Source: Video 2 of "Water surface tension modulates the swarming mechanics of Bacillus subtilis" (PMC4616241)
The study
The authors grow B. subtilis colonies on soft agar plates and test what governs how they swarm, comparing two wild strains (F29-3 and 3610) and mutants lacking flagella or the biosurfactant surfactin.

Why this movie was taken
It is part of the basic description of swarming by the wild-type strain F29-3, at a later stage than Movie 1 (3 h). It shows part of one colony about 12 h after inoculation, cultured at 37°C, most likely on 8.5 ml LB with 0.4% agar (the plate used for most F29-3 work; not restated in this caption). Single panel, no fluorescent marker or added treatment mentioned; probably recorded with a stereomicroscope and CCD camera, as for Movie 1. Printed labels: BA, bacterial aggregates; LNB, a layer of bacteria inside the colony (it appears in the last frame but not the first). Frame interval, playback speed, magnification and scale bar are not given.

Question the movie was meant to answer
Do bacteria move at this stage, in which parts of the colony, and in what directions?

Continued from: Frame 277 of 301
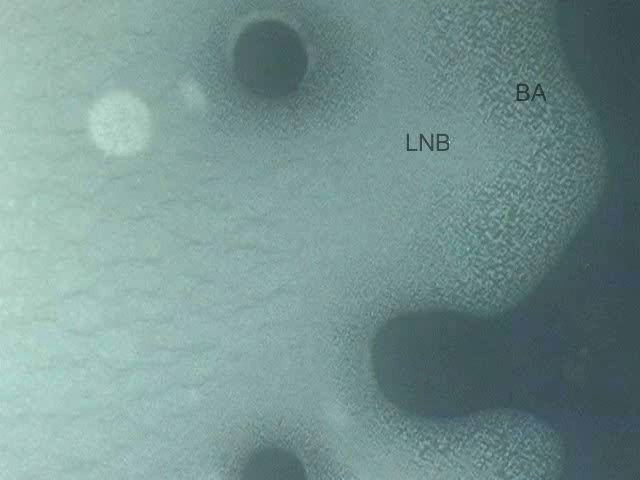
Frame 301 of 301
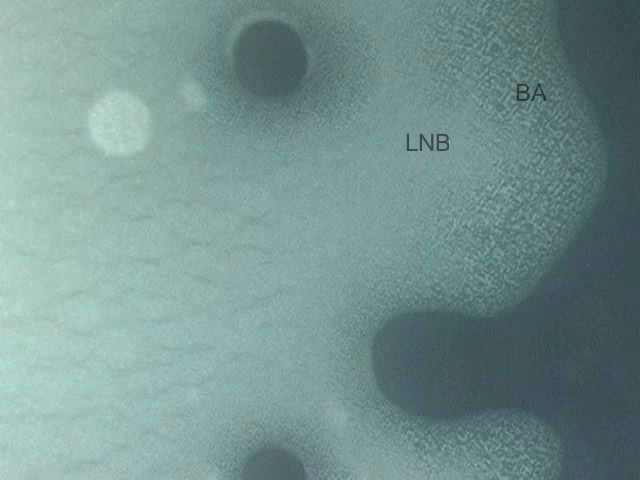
The bacteria at the margin are still mixing in place as the movie ends. In the aggregates (BA), the cells replace the mesh in both lobes through the interval, without a lasting change in clump size or zone width, while the rim, bay and round gaps hold their borders.

In the dense inner layer, the wavy lines end where they began. Many look like longer, gently curved arcs in the last, refreshed frame, joined into a loose net around rounded patches, but this is the same fixed pattern of furrows. It has kept its place throughout, so the surface of the interior is not flowing.

LNB may name only the smooth band behind the aggregates or the whole inner layer. The interior surface behaves as a nonmotile layer; the smooth band adds only a faint flicker, which may come from cells moving within or under it. So the bacteria are clearly motile at the margin, and more weakly around the bay and gaps, but not visibly in the interior. Their clumps shift toward all sides with no net outward drift, and any expansion is too slow to see here.

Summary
About 12 h after inoculation, this *B. subtilis* F29-3 colony has an actively mixing margin around a still interior, and does not visibly spread. From other work, flagella drive swarming cells, surfactin helps the film wet agar, and growth supplies more cells. In frames 1–5, the aggregates (BA) near the front already rearrange, and through frame 301 they keep replacing their mesh in both lobes, almost completely within about four frames, while its coarseness, zone width and pace stay constant. Weaker churning borders the bay and the round gaps. In the dense inner layer, the wavy lines keep the same places from start to end; their apparent changes come from compressed detail being refreshed. They are probably fixed furrows in a cohesive layer of nonmotile cells, which LNB probably stands for, since the authors describe such a floating layer covering most of the colony at 3 h. The outer rim, bay and gaps held their borders, so the liquid edge probably confines the motile cells. The frame interval is unknown, so no speeds can be given.

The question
Yes, bacteria move at this stage, mainly in the aggregates of both lobes and more weakly around the bay and gaps, seen most directly in frames 1–5 and 81–85. The surface of the dense interior shows no movement: its lines match between early and late frames. The smooth band at the LNB label shows only a faint flicker, about a quarter as strong as at the front, so cells may move within or under it. Directions: about half of the bright clumps in the main lobe can be matched from one frame to the next, and those that shift go to all sides in similar numbers, with no net drift toward the rim. This fits movement in all directions, although clumps are followed here and not single cells. The outer edge shows no measurable advance.

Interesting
1. Vigorous mixing brings no visible expansion. Wetting or water supply, rather than motility, may limit spread at this stage. I am confident of the observation over this movie, but not of the cause. Timed, longer recordings with added surfactin or varied agar moisture would test it.

2. Graininess and churning also surround the bay and the round, apparently cell-free gaps, finer and weaker than in the lobes. Moving cells may be visible wherever the film is thin and not covered by a still layer, rather than forming a special front population. I am moderately sure. Measuring film depth while tracking sparsely labelled fluorescent cells would test this, and would show whether cells move beneath the LNB.

3. The interior keeps its furrows while the margin churns. In other *B. subtilis* swarms, a nonmotile, multilayered centre trails a highly active front [PMC9200279], and a similar division may exist here. I am confident that the surface pattern is fixed, but unsure whether matrix holds it or what lies below. A matrix mutant, and a motility reporter imaged in depth, would separate these.

